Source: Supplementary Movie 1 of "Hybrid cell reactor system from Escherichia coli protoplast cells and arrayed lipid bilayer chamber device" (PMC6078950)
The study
The authors make E. coli protoplasts (outer membrane and most of the cell wall removed) and let them fuse with lipid bilayers sealing the tops of micron-sized chambers in a fluoropolymer layer on glass. A chamber that has received a protoplast's contents and membrane is called a hybrid cell.

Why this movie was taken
It belongs to the long cultivation of hybrid cells on the microscope stage, used to look for signs of growth. The view is from above onto the array of round chambers (4 or 4.5 µm wide in the devices used; which one is not stated here). Bright field (grey) is merged with GFPuv fluorescence (green), which marks protoplast-derived contents. Neither the chamber solution nor the bilayer was dyed, so bilayer integrity cannot be checked: a green structure may be a hybrid cell or an intact protoplast held in a chamber. One image every 6 min for more than 10 h, played at 10 frames per s. Cyan scale bar 5 µm.

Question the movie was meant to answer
What, if anything, happens over hours to the shape, size and position of the GFPuv-containing structure?

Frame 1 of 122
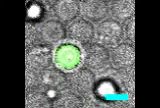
The system is the contents of an E. coli protoplast, housed in a micron-sized well. Stripping the outer membrane and most of the peptidoglycan leaves cytoplasm enclosed by the inner membrane alone, so the cell loses its rod shape and rounds up under membrane tension, with little wall to resist osmotic swelling. When such a protoplast fuses with the bilayer sealing a chamber, its membrane joins that bilayer and its DNA, ribosomes, enzymes and GFPuv enter the chamber, which then sets the shape in place of the wall. If metabolism and lipid synthesis continue, the hybrid cell might add membrane and volume; the long cultivation asks whether it does.

At the start, one GFPuv-filled body sits at a single site in the array while the neighbouring chambers show no GFPuv. It is nearly circular and roughly 5 µm across by the scale bar, about the width of a chamber, with no bud or extension. GFPuv fills it almost to its sharp, refractile edge, so this soluble protein is being retained behind a barrier. That fits either a hybrid cell filling its chamber or a swollen, intact protoplast lodged there; the frame cannot separate them. The bright, GFPuv-free bodies nearby are probably lipid or oil droplets, or trapped bubbles, rather than cells.

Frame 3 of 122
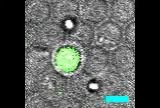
The GFPuv-containing body is holding its volume and contents: over these 12 min it stays round, about 5 µm across, with no bud or extension. Soluble GFPuv would escape a chamber-sized compartment within seconds through a sizeable opening, so the filled interior suggests a membrane that remains largely sealed, though this cannot show whether that is a protoplast's own membrane or a fused bilayer. The body also keeps its place relative to the neighbouring chambers, as expected if a chamber holds it. The lack of visible enlargement says little about growth yet, since even healthy E. coli needs about 20 min to double in rich medium, and cells without walls would probably grow more slowly.

The bright, GFPuv-free bodies are gone by the next image, and different ones lie elsewhere 6 min later, so they are probably drifting through the solution above the array; my earlier suggestion that they might be trapped bubbles looks wrong.

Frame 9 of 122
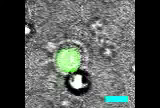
The GFPuv-containing body keeps its contents and its width of about 5.3 µm over these 30 min, while the refractile outline around it spreads on one side. Toward one neighbouring chamber the outline moves from about 3.8 to 4.3 µm from the body's centre, and by about 0.5 µm on the adjoining sides, but it stays at about 2.9 µm on the far side. A focus change should shift the fringe more evenly, so the membrane over the chamber is probably beginning to bulge out across the array surface. New membrane, osmotic swelling or lipid drawn from the surrounding bilayer could each supply it. GFPuv does not visibly follow, so the bulge may be too thin to show any.

A large refractile body, probably a lipid or oil droplet, now overlaps the GFPuv body's edge, yet the body stays in place, as expected for a structure held in a chamber. The apparent loss of roundness there is probably the droplet's dark fringe.

A very faint possible GFPuv haze persists beside the body, so my statement that neighbouring chambers lack GFPuv was too firm; it is too weak to call leakage.

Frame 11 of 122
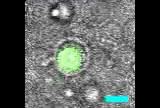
The outline around the GFPuv-containing body keeps creeping outward, while the GFPuv itself holds its contents, place and width of about 5.3 µm, 54 min into the cultivation. Toward the same neighbouring chamber the outline now lies about 4.5 µm from the body's centre, against 4.3 µm 12 min earlier, and the far side has not moved. The step is small, but it continues the same one-sided trend, which supports a membrane bulge leaning over the partition. The dark, GFPuv-poor gap inside the rim is then the bulge itself, holding too little GFPuv to see. Growth, swelling or lipid flow remain possible sources.

The large droplet that overlapped the edge was gone by the next image, 6 min later, and the body is again nearly circular with no dent or loss of GFPuv. This supports reading the earlier flattening as the droplet's dark fringe, and the contact neither visibly dislodged nor ruptured the structure. Because the gap remains after the droplet has left, on the side away from it, the droplet did not cause it.

The faint haze alongside remains without clearly strengthening, which argues against rapid leakage.

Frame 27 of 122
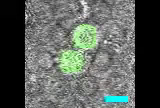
The GFPuv compartment now occupies a neighbouring chamber, after its membrane spread over that chamber for about an hour. The leading outline moves from about 4.5 to 6.0 µm from the original body's centre in 24 min, then slows and reaches about 6.6 µm, making a pear shape that covers the neighbouring site. The original GFPuv disc keeps its width throughout, and only a very faint haze appears inside the extension. Then, within one 6 min interval, a GFPuv body about 5 µm across stands there. This order suggests that the bulge first covered the chamber's bilayer and then broke or fused through it, letting contents drop in.

The bodies lie about 6 µm apart, the spacing of the array, which favours filling of a second chamber over free division. The original becomes slightly dimmer and patchier, as sharing would predict, but its earlier signal is too near the display maximum to tell sharing from new synthesis. In other wall-less bacteria, excess membrane synthesis drives blebs and tubes (PMC4244569); here swelling or lipid flow could do the same. A second protoplast arriving is less likely, given the outline that came first.

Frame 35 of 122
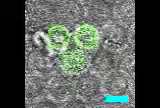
The GFPuv-containing material now occupies a third site, in one abrupt step after a pause. For about 36 min the two bodies keep their places and sizes, though the original weakens slightly while the second strengthens, so contents may still be passing between them. Then, within a single 6 min interval, a third body 4.5 to 5 µm across appears. All three centres lie about 6 µm apart in a near-equilateral triangle, the spacing of the empty chambers, which strongly supports filling of neighbouring chambers over free division or budding.

At that step the original and second bodies each lose about a quarter of their GFPuv signal, and the third holds roughly what they lost. This is good evidence for redistribution from both, probably through a brief opening that reached all three; focus or display changes would not be expected to balance so closely, but cannot be ruled out.

The irregular refractile material beside the new body may be displaced lipid or membrane, so bilayer rupture or fusion is a plausible cause. No clear outline covers this site beforehand, unlike the second, yet the loss from both neighbours makes arrival of another protoplast unlikely.

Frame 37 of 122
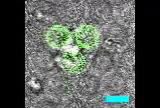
The three GFPuv-containing compartments hold their contents and places over these 6 min, so the abrupt spread to a third site is followed by a pause. All stay about 5 µm across and about 6 µm apart, which fits chambers fixing their outlines. Retaining GFPuv means any opening that let it spread has probably resealed, or that the compartments still share one enclosed volume.

The refractile material has changed: the mass on the outer side of the third body is gone, and bright material now lies where the three meet, partly across the original body. It may be lipid or membrane rearranging over the partitions, but a drifting droplet could look the same. It shows no clear GFPuv of its own, so I would not call it an open bridge. Its mobility also weakens my earlier reading of the refractile material as lipid displaced by bilayer rupture.

The stronger rims are not evidence that soluble GFPuv has moved to the membrane, since bright-field contrast and compression affect the merged image.

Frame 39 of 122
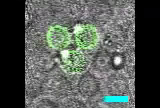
The three GFPuv-containing compartments stay in the paused state, keeping their places and their roughly 5 µm widths for another 12 min. No fourth site fills, so whatever let GFPuv reach the third chamber is not driving continuous spread. The second and third hold their GFPuv, while the original weakens and is now the dimmest of the three, as expected of the compartment that supplied the others, although bright material over its edge hides part of it.

The refractile mass at their junction was gone by the next image, when the original body showed as a complete GFPuv-filled disc. The patches across it were therefore probably overlying material, not loss of contents. Bright material now overlaps the edges of the original and second bodies, and a round, GFPuv-free droplet lies nearby. Such rapid turnover favours drifting lipid or oil droplets over the membrane rearrangement I suggested, though a small bright spot beside the original body stays put and may be attached to the surface.

With the junction clear, the gaps between bodies look GFPuv-poor. That fits separate chambers, but a thin or dim connection could still escape detection.

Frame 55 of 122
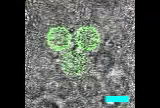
The three GFPuv-containing compartments remain in a stable, sealed-looking state for another 78 min, so the pause since the third site filled now lasts 1.6 h. Each stays about 5 µm across and keeps its place, and no fourth site fills, although a faint round outline, probably an empty chamber, lies about 6 µm from the original body. Steady membrane growth overflowing from chamber to chamber should probably have shown some extension by now; occasional membrane fusion or failure followed by resealing fits better, though slow upward growth would be hidden.

The original compartment stays about a quarter weaker in GFPuv than its two recipients throughout. GFP diffuses at 3 to 14 µm²/s even inside E. coli (PMC3182251), so an open connection this short should even out concentrations within seconds to minutes. A lasting difference therefore argues against a freely shared volume. Passive sharing alone should not leave a donor weaker than its recipients; a shallower filling, different height or bulk flow could do so. The bright material over two edges is gone, leaving the bodies intact, again consistent with passing droplets.

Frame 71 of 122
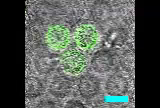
The three GFPuv-containing compartments stay in their resting state for another 84 min, so the pause since the third site filled has reached 3.0 h. Each remains about 5 µm across at the same spacing, and none divides, buds or visibly loses its contents; their GFPuv signals hold steady or rise slightly. Any growth is therefore too slow to see from above or hidden in height, and the two earlier additions look increasingly like isolated membrane fusions or failures that resealed, rather than stages of steady growth. Steady GFPuv also means that bleaching, leakage and breakdown are together slow, or balanced by new synthesis.

The original compartment still looks weaker in GFPuv, at about 0.7 of the other two, which again argues against an open connection. Faint haze between the second and third bodies comes and goes, within image noise, so it does not show a bridge.

Droplets cross all three compartments during this time and leave them intact. A faint arc now borders the neighbouring site beside the original body. It could be spreading membrane like the rim before the second site filled, but it encloses no clear GFPuv, and an empty chamber's edge at a different focus would look similar.

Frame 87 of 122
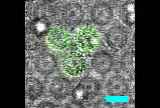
The three GFPuv-containing compartments remain in place for another 78 min, 4.3 h after the third site filled. Each keeps its position and roughly 5 µm width, with no bud, division or fourth filled site, so any growth is still too slow to see from above or hidden in height.

Empty neighbouring chambers now show as complete round outlines on the same 6 µm close-packed spacing. The three GFPuv bodies sit exactly where chambers belong, strong support for chamber filling over division. The arc beside the original body proves to be one such outline without GFPuv, so my suggestion of spreading membrane looks wrong.

GFPuv holds until about the last 20 min, then starts to slip in all three, most clearly in the third, which a droplet touches. The shared decline suggests a common cause such as a focus change or slow loss, not damage by the droplet, and no neighbour gains GFPuv. The original is still the dimmest, by about a quarter, so the compartments have not evened out, and the case against an open connection stands.

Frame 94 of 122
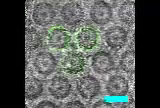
The three compartments appear to be losing GFPuv, or it is leaving the plane in view, so their stable rest ends over these 36 min. The third compartment hollows first and the second follows, so both now show GFPuv mainly as a ring, while the original dims across its area without a clear ring. All three fall together, to about half, mostly within the last 30 min. They keep their places and roughly 5 µm widths, and no fourth site fills.

This takes tens of minutes, too slow for a wide rupture, which would release soluble protein within seconds. Small leaks are possible, but three separate leaks starting at once would be a coincidence unless they share a cause. Bleaching alone fits poorly, since GFPuv had held steady for hours before. Empty chambers sharpen over the same minutes, so drifting focus is a strong alternative that could dim all three at once and make rings. Otherwise the rim might hold GFPuv bound near the membrane or a thin layer of cytoplasm along the chamber wall. Nothing here indicates growth.

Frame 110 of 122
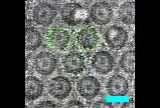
The three compartments keep fading slowly but remain distinct, so they seem to be winding down in GFPuv signal, by gradual loss, bleaching or continued focus drift, and not rupturing or growing. Over these 78 min GFPuv weakens by about a third in the original and second compartments and less in the third. The original is now faint and strongest along one side, while the other two still show dimmer, uneven rings. All three keep their places and roughly 5 µm widths. No neighbouring chamber gains clear GFPuv, so any lost protein would have to escape into the solution above, where dilution would hide it.

The rings persist without steadily emptying: the interiors of the second and third compartments look fuller and hollower by turns. That weakens my account of progressive hollowing. Empty chambers also show concentric dark and light rings and are still sharpening, so bright-field contrast and focus probably shape part of the pattern.

A droplet crosses the third compartment, and another passes beside it, leaving its ring intact. About 6.2 h have now passed since the third site filled, without another spread or division.

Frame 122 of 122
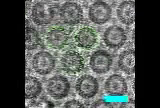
The three compartments end the movie still distinct and retaining some GFPuv, 7.2 h after the third site filled. Over these last 60 min none spreads, buds, divides or ruptures. The second and third keep their uneven rings, and the original stays faint, without clear further loss. My description of compartments steadily winding down was therefore too strong: any leak is very slow, or bleaching has flattened out.

Both rings follow the chamber rims, and the apparent narrowing of the second body reverses by the end, so it is probably not a shape change. GFPuv haze between the second and third persists through much of the interval but weakens at the end; a thin layer of contents over the partition is possible, but blur and compression could produce it too.

Across about 10 h, the structure's membrane outline spread sideways for 2 h, its GFPuv then entered two neighbouring chambers in abrupt steps, and it stopped. Growth may have supplied the membrane, but swelling or lipid flow explains the spread as well, and an undyed bilayer cannot decide between them.

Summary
A protoplast's cytoplasm is held by its inner membrane alone, so it rounds up and spreads wherever that membrane yields. In a hybrid cell, the chamber wall and fused bilayer hold the contents instead. One GFPuv-filled body kept a width of about 5.3 µm for 2.1 h, while a refractile outline, probably membrane, bulged from it on one side, from about 3.5 to 6.6 µm from its centre, until it covered a neighbouring chamber. At about 2.2 h that chamber filled with GFPuv within one 6 min interval, and at about 2.9 h a third filled just as abruptly. The three then kept their places and widths to the end, about 10.1 h (times count distinct images only, since about every sixth frame repeats the one before). From about 7 to 7.8 h GFPuv fell to about half in all three together and became more ring-like, without visible rupture.

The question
The movie answers this partly. The structure does enlarge: its outline spreads sideways (frames 1, 11 and 25), and one GFPuv body becomes two at frame 27 and three at frame 35. These have chamber-like width and the 6 µm spacing of the empty chambers (frames 87 and 122). The original stays in its chamber throughout and ends faintest; the other two are recipients. The structure does not divide freely, and occupies no further site through frame 122.

The cause is unanswered. The sideways bulge could come from membrane growth, osmotic swelling or lipid flow, and fusion with or failure of neighbouring bilayers could let contents in. Wall-less giant E. coli can double in volume in about 1.1 h, and some hybrid cells make protein (PMC6463199), so growth is plausible, but height is unseen. Nor can we tell a hybrid cell from a trapped protoplast that later opened. In the paper's other movie, one body's outline widens smoothly from about 5 to over 8 µm after about 6 h and no neighbour fills, so bulging does not require chamber filling.

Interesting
1. The bulge comes first and the GFPuv follows in one step. This suggests that membrane spreads over a neighbour's bilayer and then fuses or breaks through. I am fairly sure of the order at the second chamber, unsure of the mechanism; the third filled without a clear outline. A membrane dye, a second dye in the chamber solution and faster imaging would show openings, and an inhibitor of lipid synthesis would test growth.

2. The third chamber's GFPuv roughly equals what the first two lost, so it was probably shared and not newly made. Yet the original then stays at about 0.7 to 0.8 of the recipients' signal for 7 h, although passive sharing should not leave a donor weaker. Depth or height may differ, or the openings closed. Confocal stacks, and bleaching one compartment to see whether the others refill it, would test this.

3. GFPuv falls in all three compartments at once and turns ring-like. I suspect drifting focus, because empty chambers sharpen over the same minutes, but a shared leak or protein held near membrane could contribute. Fluorescence-only stacks, with a bleaching control and a membrane marker, would separate these.

